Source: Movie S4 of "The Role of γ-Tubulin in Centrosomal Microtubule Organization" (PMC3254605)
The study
The authors use RNAi in early C. elegans embryos to deplete γ-tubulin (TBG-1) or SPD-5, a component of the pericentriolar material, the matrix around the centrioles in the centrosome. They examine microtubules and centrioles mainly by electron tomography, supported by light microscopy.

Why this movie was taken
It is the live light-microscopy comparison that goes with the SPD-5 depletion. Two embryos are shown side by side: wild type (left) and spd-5(RNAi) (right). Both express β-tubulin::GFP, shown in greyscale, which reports tubulin, both in microtubules and unassembled. The methods list a strain that also carries histone::GFP; the caption names only β-tubulin::GFP, so whether histone is also labelled here is unsure. Imaging was by spinning-disc confocal. Each panel has its own printed clock, read here as min:s, running from about -8:24 to about 15:03 (left) and -8:25 to 15:10 (right), roughly 10 s per frame over 142 frames. What time zero marks is not stated. No scale bar is given.

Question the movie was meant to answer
How does the tubulin signal change over time in each embryo, and does it differ between wild type and spd-5(RNAi)?

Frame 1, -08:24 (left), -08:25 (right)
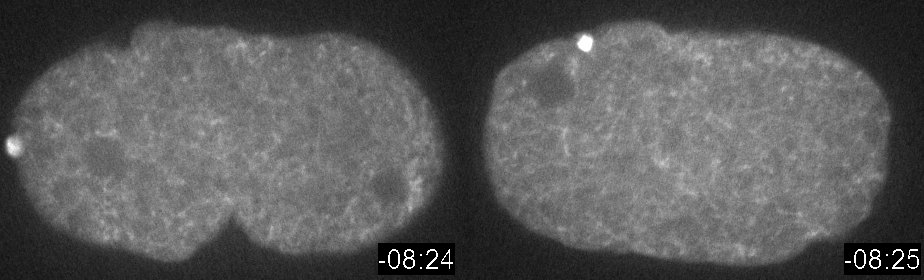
Each panel is a one-cell C. elegans embryo before first mitosis, when oocyte and sperm pronuclei are still separate. The sperm brings the centrioles. Normally SPD-5 builds pericentriolar material around them, which recruits γ-tubulin and other factors that nucleate and anchor microtubules. The resulting asters help bring the pronuclei together and then form the spindle poles. Depleting SPD-5 tests how much of this microtubule organization depends on that matrix.

The wild-type zygote is polarizing: its cortex contracts into a deep pseudocleavage furrow, a transient ingrowth that normally relaxes without dividing the cell. Two pronuclei exclude tubulin and appear as dark discs. The one nearer the bright polar body is probably maternal, and the one at the opposite, posterior end is probably paternal. Tubulin is enriched between the latter and the posterior cortex, perhaps around the young sperm centrosomes, though no compact aster is resolved.

The spd-5(RNAi) zygote shows one clear pronucleus beside its polar body, probably maternal, and milder cortical indentations. No posterior tubulin focus is evident, but the paternal pronucleus may be out of focus. Short microtubules or bundles run through the cytoplasm in both embryos, so assembly without an obvious centrosomal focus is not unique to the depletion.

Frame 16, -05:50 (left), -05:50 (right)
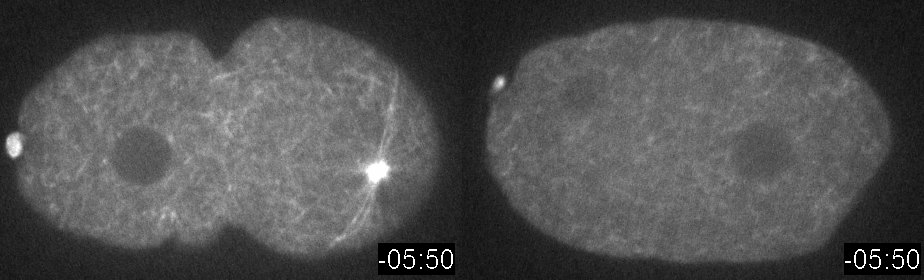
The wild-type sperm centrosome matures into a strong microtubule-organizing centre. Within about 20 s, tubulin condenses into a compact focus between the paternal pronucleus and the posterior cortex, which supports the earlier guess about the young centrosomes. That focus fades by about -06:40, probably through defocus. From -06:10 a larger, brighter aster appears on the opposite, inner side of the same pronucleus, with long bundles sweeping to either side. It is either the first centrosome after moving around the envelope or its sister. SPD-5-dependent matrix is probably recruiting γ-tubulin and increasing nucleation. The maternal pronucleus enlarges and shifts posteriorly by just under a tenth of the cell's length, while the pseudocleavage furrow persists.

In spd-5(RNAi), a second pronucleus, presumably paternal, comes into view in the posterior half, so it was probably out of focus before. It barely moves and carries no aster, although several planes pass through the cell. The maternal pronucleus, still in the anterior third, moves posteriorly about as far as in wild type, so this early motion needs no visible aster and may follow cytoplasmic flow, although focus changes could exaggerate it. Short microtubules remain, dense when the plane reaches the cortex at -07:15 to -07:03. Thus assembly continues, but centrosomal focusing is missing. No deep furrow forms.

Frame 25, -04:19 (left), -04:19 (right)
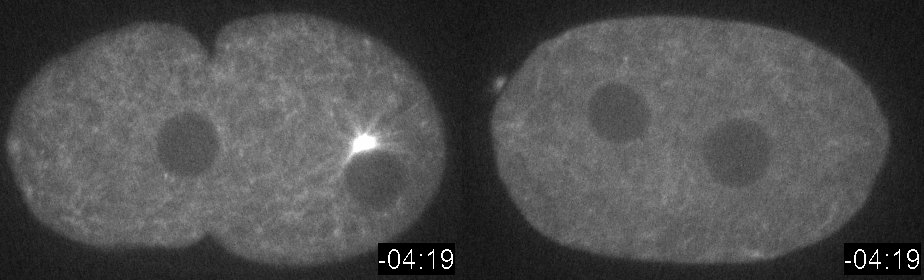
In wild type, the maternal pronucleus is migrating toward the sperm centrosome, reaching the furrow and covering ground faster after about -04:40. In other work, such acceleration reflects dynein hauling the nucleus along astral microtubules toward their minus ends. No filaments bridging the gap are resolved here. The aster's long curved bundles give way to a more radial array. Once the paternal pronucleus comes into the focal plane, the centrosome appears pressed against its envelope, probably through known ZYG-12/dynein linkage. The sister centrosome is still not seen.

In spd-5(RNAi), no aster appears beside either pronucleus, yet both drift slowly toward the cell centre, the maternal one by about 8% of the cell's length and the paternal one, now moving anteriorly, by about 6%. Cytoplasmic flow or unfocused microtubules might move them, though focus exaggerates the maternal shift. The maternal drift does not accelerate as in wild type, which fits a missing aster. A long filament seen once near the posterior cortex shows extended microtubules or bundles without a visible centrosomal focus. The pronuclei are enlarging in both embryos, probably by nuclear import, so the nuclear cycle seems to progress without asters.

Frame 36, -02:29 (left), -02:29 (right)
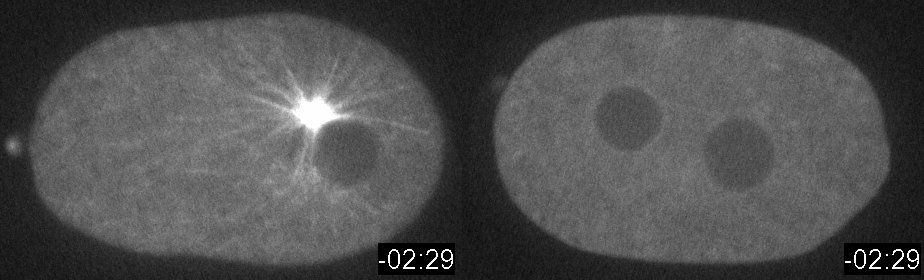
In wild type, the maternal pronucleus is captured by the sperm aster and pulled in. Its advance steepens up to about -03:19, when it reaches a fan of microtubules along the anterior face of the paternal pronucleus. This supports dynein-driven transport along astral microtubules. It then leaves focus, leaving at most a faint shadow beside the aster, so meeting is probable but not seen directly. The centrosome and paternal pronucleus move together away from the posterior cortex, beginning centration, as the aster brightens and extends longer rays, probably through continued matrix growth. The pseudocleavage furrow relaxes without dividing the cell.

In spd-5(RNAi), no aster forms and the pronuclei remain apart. The maternal one creeps posteriorly, then stalls by about -03:09, while the paternal one hardly moves, so the earlier drift was limited and did not lead to meeting.

The fine cytoplasmic microtubule texture fades in both embryos. This may reflect cell-cycle change, or a deeper focal plane, rather than SPD-5 loss.

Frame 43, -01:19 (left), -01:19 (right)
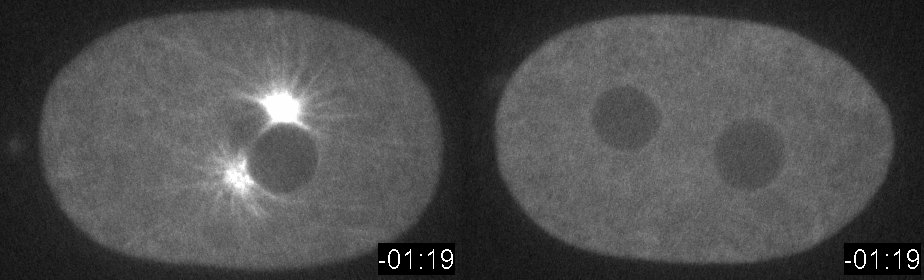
In wild type, the nucleus–centrosome complex is centring. The paternal pronucleus and its attached aster travel anteriorly together at a fairly steady pace, covering about one-sixth of the cell's length. In other work, dynein anchored in the cytoplasm and at the cortex pulls on astral microtubules to drive this movement. The sister centrosome finally appears on the other side of the same pronucleus. Its diffuse microtubules resolve into a compact aster by -01:19, probably mainly because it enters the focal plane, as the polar body dims then. A faint tubulin-poor area between the two asters is probably the defocused maternal pronucleus, which strengthens the case that the pronuclei have met. The centrosome axis is still oblique to the cell's long axis.

In spd-5(RNAi), no aster forms and the pronuclei stay apart. The maternal one is essentially stationary, while the paternal one drifts slightly posteriorly. Neither meeting nor centration begins, consistent with both requiring organized centrosomal asters.

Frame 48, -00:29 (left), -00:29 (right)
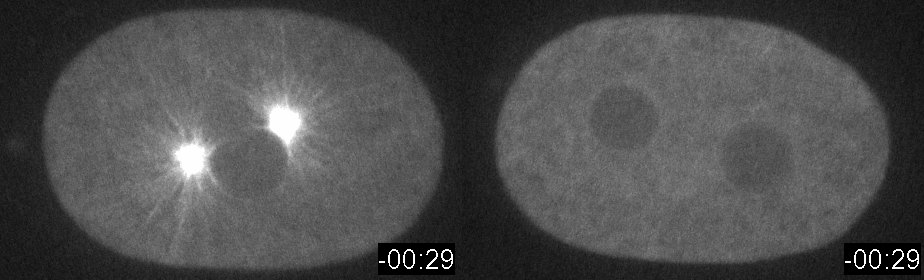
The wild-type nucleus–centrosome complex rotates while finishing centration, preparing a spindle along the anterior–posterior axis. In 50 s the line joining the asters swings from steeply oblique to about 20° from the long axis, and the paternal pronucleus advances to near the cell centre. In other work, dynein pulling on astral microtubules drives both movements; long rays here reach toward the cortex. The anterior aster becomes as compact and bright as its sister, through better focus and perhaps continued centrosome maturation. The maternal pronucleus briefly sharpens against the paternal one between the asters, making meeting nearly certain, before fading again.

In spd-5(RNAi), there is still no aster, meeting or rotation, and the paternal pronucleus drifts slightly further posteriorly.

Nuclear contrast softens in both embryos by -00:29. This might be early tubulin entry as the envelopes become permeable before mitosis, but defocus could explain it, especially for the blurred paternal pronucleus in spd-5(RNAi).

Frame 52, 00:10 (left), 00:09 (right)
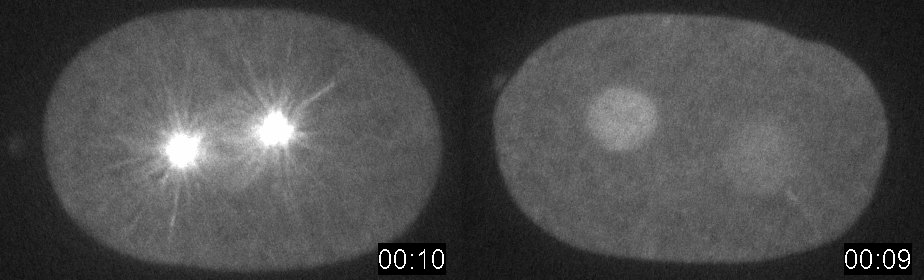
Both zygotes are entering mitosis: their nuclear envelopes become permeable, and tubulin floods the former pronuclear spaces. In wild type, the dark paternal pronucleus almost loses contrast by -00:19, then the region between the asters becomes brighter than the cytoplasm from 00:00. In spd-5(RNAi), the maternal pronucleus goes from dark to matching the cytoplasm to bright between -00:20 and 00:00, and the paternal one follows about 10 s later. Time zero is therefore probably aligned to envelope breakdown.

Simple equilibration would only erase the contrast, so tubulin is being concentrated there: the maternal space ends about half again as bright as the cytoplasm. In other C. elegans work, soluble tubulin concentrates in the nuclear volume at this stage, with binding to a nuclear component and exclusion of organelles from the spindle region both proposed [PMC11042349]. The diffuse, even discs here fit soluble tubulin, though unresolved microtubules could contribute. The enrichment needs neither asters nor pronuclear meeting.

The wild-type asters flank this tubulin-rich zone, and their axis rotates slightly closer to the long axis. In spd-5(RNAi) no poles form; a short filament or bundle appears beside the paternal nuclear region, its origin unclear.

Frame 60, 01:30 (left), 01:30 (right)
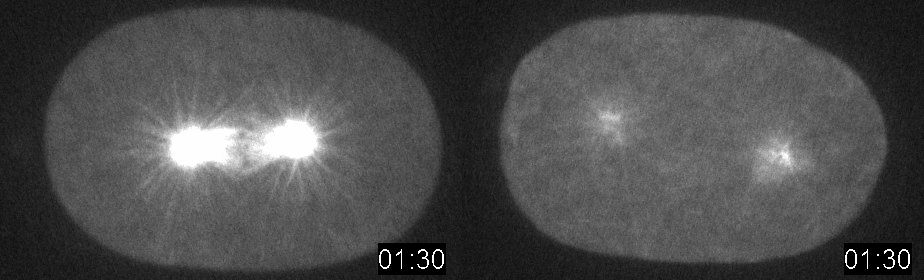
The wild-type zygote builds its bipolar spindle within about a minute. From 00:20 microtubules grow inward from both asters into the former nuclear space, and by 00:40 curved bundles arch around it. They then thicken into two dense half-spindles facing a tubulin-poor gap, probably the congressing chromosomes. A histone::GFP label should make that gap bright, so its darkness argues against visible histone here. The axis swings to within about 5° of the long axis as pole separation grows only slightly, so there is no sign of anaphase.

In spd-5(RNAi), the two tubulin-rich discs persist to about 00:20, shrink and become irregular by 01:00, then give way to two small clusters of short filaments by 01:20–01:30. Tubulin thus seems to go from diffuse enrichment to local polymer, probably assembled around each chromosome set, as chromatin-dependent (Ran) pathways do elsewhere. The posterior cluster is brighter, perhaps helped by nearby sperm centrioles, or by focus. Neither cluster forms two poles, so microtubules assemble without organizing a bipolar spindle.

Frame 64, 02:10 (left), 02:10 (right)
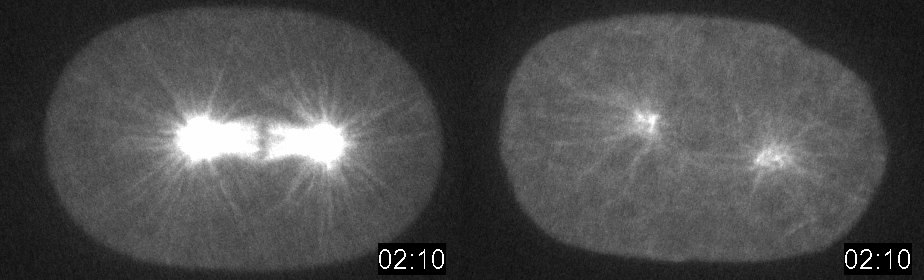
The wild-type chromosomes are probably aligning into a metaphase plate. As the half-spindles extend inward, the broad, ragged gap between them narrows to a thin straight band by 02:00, and no separating chromosome sets are evident at 02:10. The poles move apart by roughly 15%, mainly through posterior-pole movement, and the whole spindle shifts posteriorly by about 5% of cell length. This fits the stronger posterior cortical pulling known from other work, acting through the long astral rays.

In spd-5(RNAi), microtubules keep growing around the two separate, probably chromosome-associated clusters. These become more compact, radiate longer filaments and approach each other, closing over a quarter of their separation, mostly through posterior movement of the anterior cluster. A faint filament in the gap suggests that overlapping microtubules or motors could draw them together, though flow is possible. Each remains a small, irregular cluster without two poles. The anterior cluster is about as bright as the posterior one from 02:00, weakening my suggestion that centrioles favour the posterior cluster.

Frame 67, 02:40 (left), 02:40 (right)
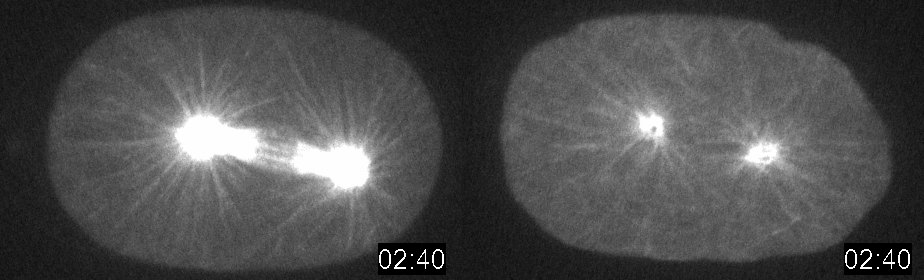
The wild-type zygote enters anaphase, probably between 02:10 and 02:20. The tubulin-poor band, until now a thin plate, widens steadily, and by 02:30 fine bundles span it, the start of a central spindle between the presumed separating chromosome sets. The poles move apart by nearly a quarter, mostly through the posterior pole, while each half-spindle keeps about the same length. Chromosomes are therefore probably separated mainly by pole separation (anaphase B). The posterior pole also swings from side to side much more than the anterior one. In other work, such rocking reflects stronger posterior cortical dynein pulling on astral microtubules; 10 s sampling is too coarse to time it.

In spd-5(RNAi), both clusters brighten and become more compact, with longer radiating filaments. Small tubulin-poor cores within them are probably chromatin, supporting chromosome-based assembly. They close by a further tenth or so, now mainly as the posterior cluster moves anteriorly, but neither becomes bipolar or splits. New shallow cortical indentations suggest increasing contractility.

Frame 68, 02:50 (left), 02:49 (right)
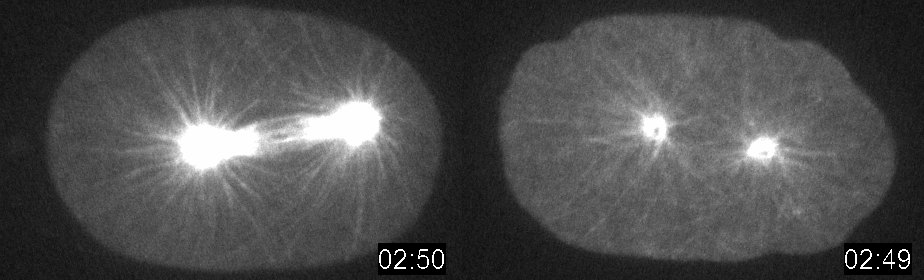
The wild-type spindle is rocking strongly as anaphase B continues. In 10 s the posterior pole crosses the cell's long axis, covering about one-sixth of the cell's width, while the anterior pole shifts only slightly, the opposite way. The spindle therefore tilts through about 20°. This supports the earlier reading of unequal cortical pulling: known posterior enrichment of the GPR-1/2–LIN-5–dynein pathway would let astral microtubules on one side briefly out-pull those on the other. Pole separation grows only about 5%, so sideways motion now dominates. Bundles spanning the widening midzone are clearer and slightly bowed, consistent with a flexible central spindle linking the two halves while the posterior end swings.

In spd-5(RNAi), neither cluster rocks or splits, as expected without paired asters for the cortex to pull on. They close by roughly another 5%. Tubulin now rings a single darker core in the posterior cluster too, consistent with microtubules surrounding compacted chromatin, though focus may contribute. Mild cortical indentations persist.

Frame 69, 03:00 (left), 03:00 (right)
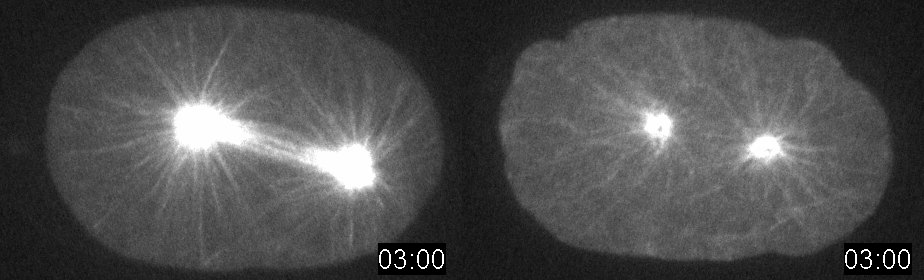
The wild-type spindle swings back: the posterior pole recrosses the long axis, moving by about one-sixth of the cell's width, as far as in the previous swing, while the anterior pole moves less and the opposite way, pivoting the spindle through about 23°. Reversal within 10 s supports true oscillation. In other work, cortical dynein pulling alternates between sides, countered by astral microtubules; periods are roughly 20 s, so sampling remains near its limit. Pole separation barely grows, yet the tubulin-poorer midzone lengthens as the dense half-spindles shorten slightly, probably through kinetochore-microtubule loss. The central-spindle bundles straighten and draw together, perhaps through bundling or tension, though the spindle's tilt in the focal plane could contribute.

In spd-5(RNAi), the clusters neither swing nor divide, and their approach pauses. The posterior cluster radiates more distinct filaments, so microtubules still grow around presumed chromatin. Its cortical indentations deepen while the wild-type cortex stays smooth, indicating contractility without a spindle midzone to position a furrow.

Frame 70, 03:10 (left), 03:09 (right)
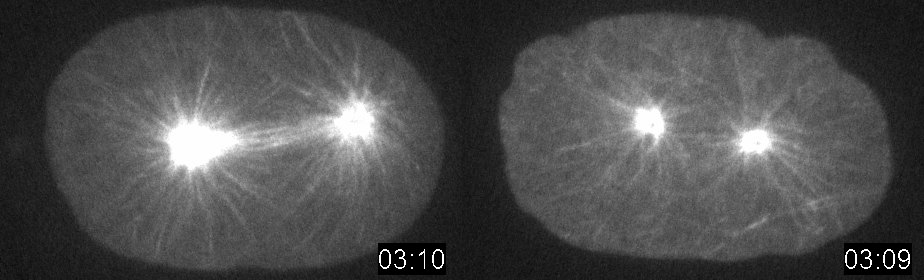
The wild-type spindle completes another half-swing as late anaphase rocking continues. The posterior pole recrosses the long axis by about one-sixth of the cell's width, while the anterior pole moves under half as far the opposite way, pivoting the spindle through about 22°. Three successive swings are therefore of similar size, with no damping yet. Pole separation stays nearly constant, so pulling now mainly rocks the spindle. The dense posterior half-spindle loses its inward-pointing cone, leaving a rounder, dimmer aster. The whole aster dims at once, so the swing has probably carried this pole partly out of focus; kinetochore-microtubule depolymerization may add to it but cannot be separated here. Several central-spindle strands separate again, so the earlier drawing together was probably tilt or focus rather than lasting bundling. No furrow has appeared.

In spd-5(RNAi), both clusters shift anteriorly together by 2–3% of cell length, with little further approach, perhaps carried by cytoplasmic flow. A long microtubule bundle brightens near the posterior lateral cortex, with no visible connection to either cluster. It could be a separate non-centrosomal array, or one newly in focus. Cortical indentations persist, and neither cluster becomes bipolar.

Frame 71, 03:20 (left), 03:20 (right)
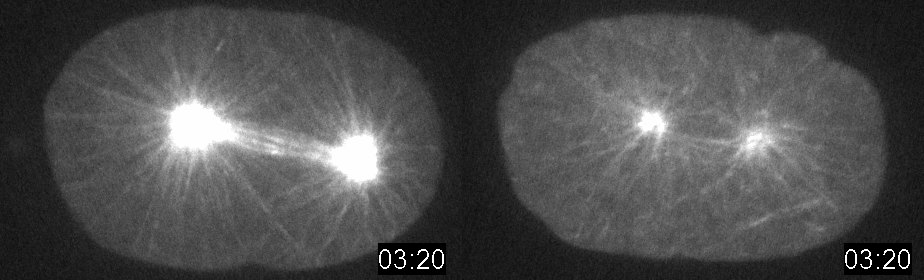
The wild-type spindle rocks again during late anaphase, but over a smaller arc. The posterior pole recrosses the long axis by about one-seventh of the cell's width, the anterior pole moves about half as far the opposite way, and the tilt changes by roughly 19°. One smaller swing cannot establish damping at this sampling. Pole separation stays nearly constant. The posterior aster is bright again with a short inward cone, which supports focus as the main cause of its one-frame dimming. Short bright segments lie midway along the central-spindle bundles, probably where antiparallel microtubules overlap. No clear furrow has formed.

In spd-5(RNAi), both clusters hold position but dim, especially the posterior one, which loosens into a star of filaments. This may be early disassembly at mitotic exit, or defocus. Faint filaments now link the clusters, without making a bipolar spindle. The lateral bundle persists, so it was not a one-frame event, while the anterior cortical indentation smooths, suggesting local relaxation.

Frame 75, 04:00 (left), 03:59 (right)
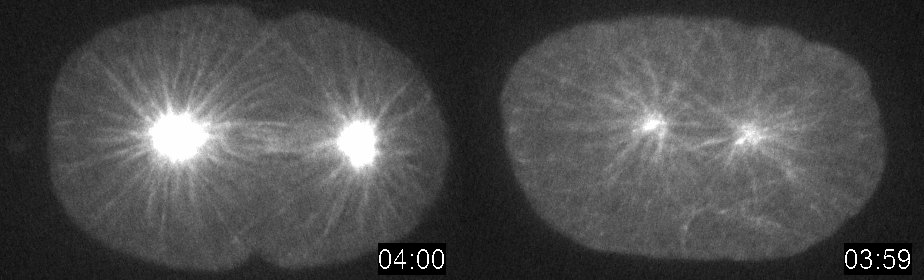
The wild-type zygote begins cytokinesis as spindle rocking dies down. After one last swing by 03:30, the tilt varies only by a few degrees, so damping is now clear. A furrow notches one side distinctly by 03:40 and the other by 03:50–04:00. It lies near the spindle midpoint, slightly posterior of the cell centre, prefiguring a larger anterior daughter. In other work, asters and central spindle together position it through RhoA and myosin. Poles separate by another 8%, now mainly through the anterior pole. The central spindle dims and splays into looser strands as asters keep long rays, consistent with mitotic exit, though defocus may contribute. The posterior aster flattens across the spindle axis, probably under cortical pulling.

In spd-5(RNAi), the clusters close by about a tenth more, linked by clearer filaments, without becoming bipolar. The posterior one rebrightens at 03:30, so its earlier dimming was partly focus; both then fade into looser stars, favouring disassembly. The straight lateral bundle gives way to curved filaments. Cortical indentations shallow, and no furrow forms.

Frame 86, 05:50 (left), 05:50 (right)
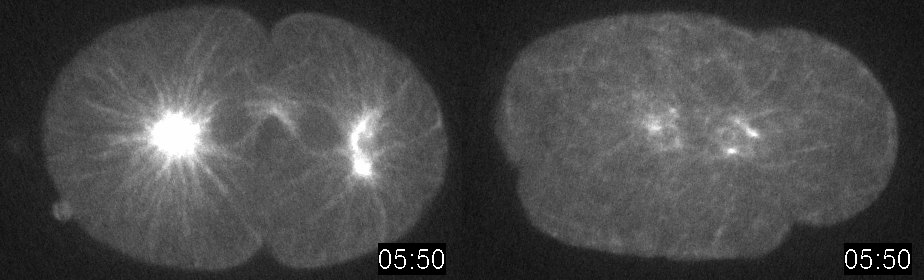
The wild-type zygote moves through telophase. Its furrow deepens modestly, though closure is not visible, while the loose central-spindle strands gather by 05:00 into one bundle, brightest at its middle, probably the antiparallel overlap. The bundle then bows steadily to one side; an unseen, unequally ingressing membrane might push it. By 05:30–05:50 tubulin-poor areas appear between the bundle and each aster, probably reforming daughter nuclei. The posterior centrosome stretches across the spindle axis and opens into a crescent, while the anterior one stays round but shrinks slightly. In other work, cortical dynein pulls apart weakening pericentriolar matrix at mitotic exit, with PP2A, and the posterior matrix deforms across the short axis and disassembles first [PMC5829501].

In spd-5(RNAi), the clusters recompact at 04:19, so their earlier loosening was at least partly focus. Their tubulin-poor cores then widen, leaving fragmented rings as long filaments fade, consistent with decondensing chromatin and nuclear reassembly. They close by about a fifth. From about 05:09 a furrow-like indentation cuts in on one side, clearly posterior to both clusters. Its opposite partner is about half as deep and lies further anterior, close to the posterior cluster, and a brief notch forms near the anterior pole at 05:30–05:50. This suggests contractility at mitotic exit without correct placement by a bipolar spindle.

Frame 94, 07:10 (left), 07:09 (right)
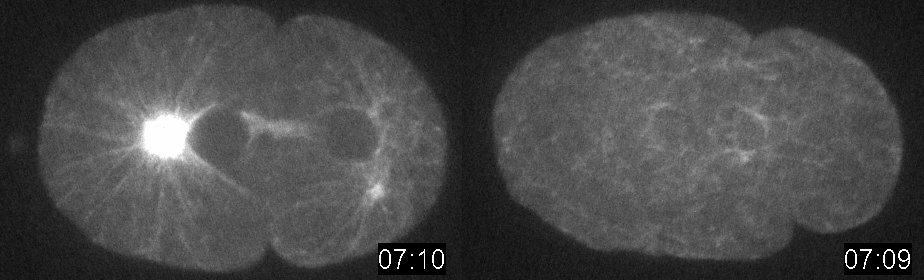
Both embryos are leaving mitosis and rebuilding nuclei that exclude tubulin, reversing the flooding seen near time zero. In wild type, the daughter nuclei expand into round, sharply bounded dark discs, probably through nuclear import into sealed envelopes, and lie close to their centrosomes. The posterior crescent resolves into two foci by about 06:00–06:20. One then fades into a strand along the nucleus while the other persists as a small aster, probably because centrioles separate as the mitotic matrix disperses, although focus may favour one. The anterior centrosome stays compact and bright, so disassembly is unequal. The central-spindle bundle straightens and dims, so its earlier bowing was reversible. Furrow closure is still not visible.

In spd-5(RNAi), the bright bundles flanking the chromatin fade, and two faintly rimmed dark discs emerge by 07:09, so nuclear reassembly needs no centrosomal asters. Both nuclei remain together, largely anterior to the misplaced furrow, whose indentations deepen without visible closure. Fine cytoplasmic microtubules become more prominent, perhaps at interphase onset or through focus.

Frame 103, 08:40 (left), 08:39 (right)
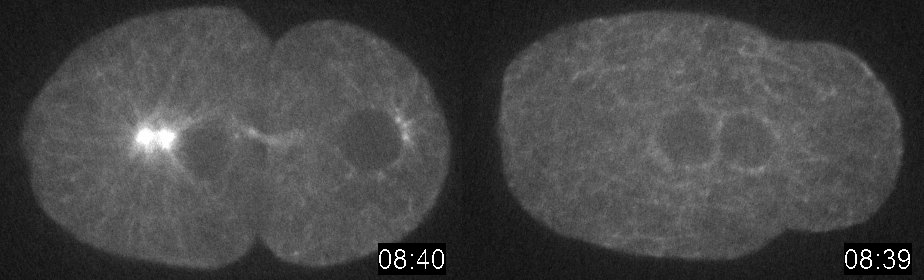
The wild-type anterior centrosome now goes through the change its posterior partner began earlier, so its disassembly was delayed, not absent. Its large tubulin mass becomes ragged by 07:40, shows two foci by 08:00 and resolves into two compact dots by 08:40, while its long rays fade. The matrix is probably dispersing around separated centrioles, which will seed the next spindle's poles. The posterior focus disperses by 07:40; a small cluster then appears behind the posterior nucleus, through either regrowth or focus. That nucleus enlarges and shifts posteriorly. A faint boundary now joins the two furrow notches, crossed by the thin, kinked central-spindle remnant, so the membrane has probably nearly partitioned the daughters, though abscission cannot be judged.

In spd-5(RNAi), the misplaced furrow regresses, most clearly between 08:10 and 08:39, so cytokinesis is failing. Without a central spindle there is probably little to stabilize it. Both nuclei enlarge and now abut inside one cytoplasm, amid scattered microtubules without any aster.

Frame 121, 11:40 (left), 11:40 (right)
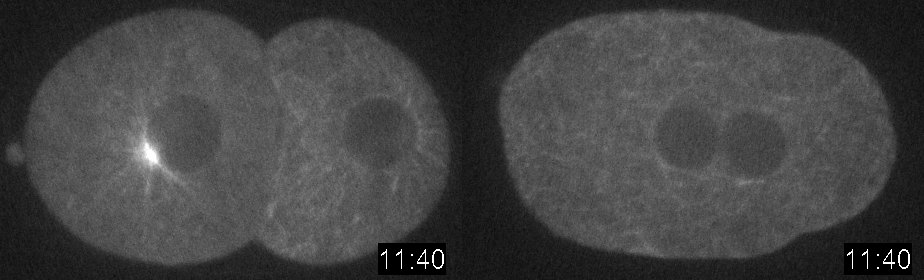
The wild-type embryo is now in two-cell interphase. The anterior cell (AB) and posterior cell (P1) are divided by a continuous boundary that bulges toward P1. The central-spindle remnant still crosses the boundary at 09:20, leaves a short fragment on the P1 side at 09:40–09:50, and is lost by 10:00. Both nuclei grow, AB's by about a quarter in diameter, probably through continued import. AB's paired centrosomal foci draw together by 10:10, lose their large tubulin mass by 10:40, then leave one compact focus against the nuclear envelope. The earlier two dots were therefore not steadily separating; their axis may have turned out of plane. By 11:40 this focus has slid along the envelope, perhaps as dynein begins separating centrosomes, with its sister unseen. P1's focus brightens briefly at 09:40–09:50, probably through focus, then only weak filaments remain.

In spd-5(RNAi), the deeper side of the misplaced furrow flattens within about 20 s, by 08:59, leaving shallow indentations. The nuclei enlarge modestly and still abut in one undivided cytoplasm, so the nuclear cycle continues despite failed cytokinesis. Scattered microtubules persist without asters, and the perinuclear rims fade.

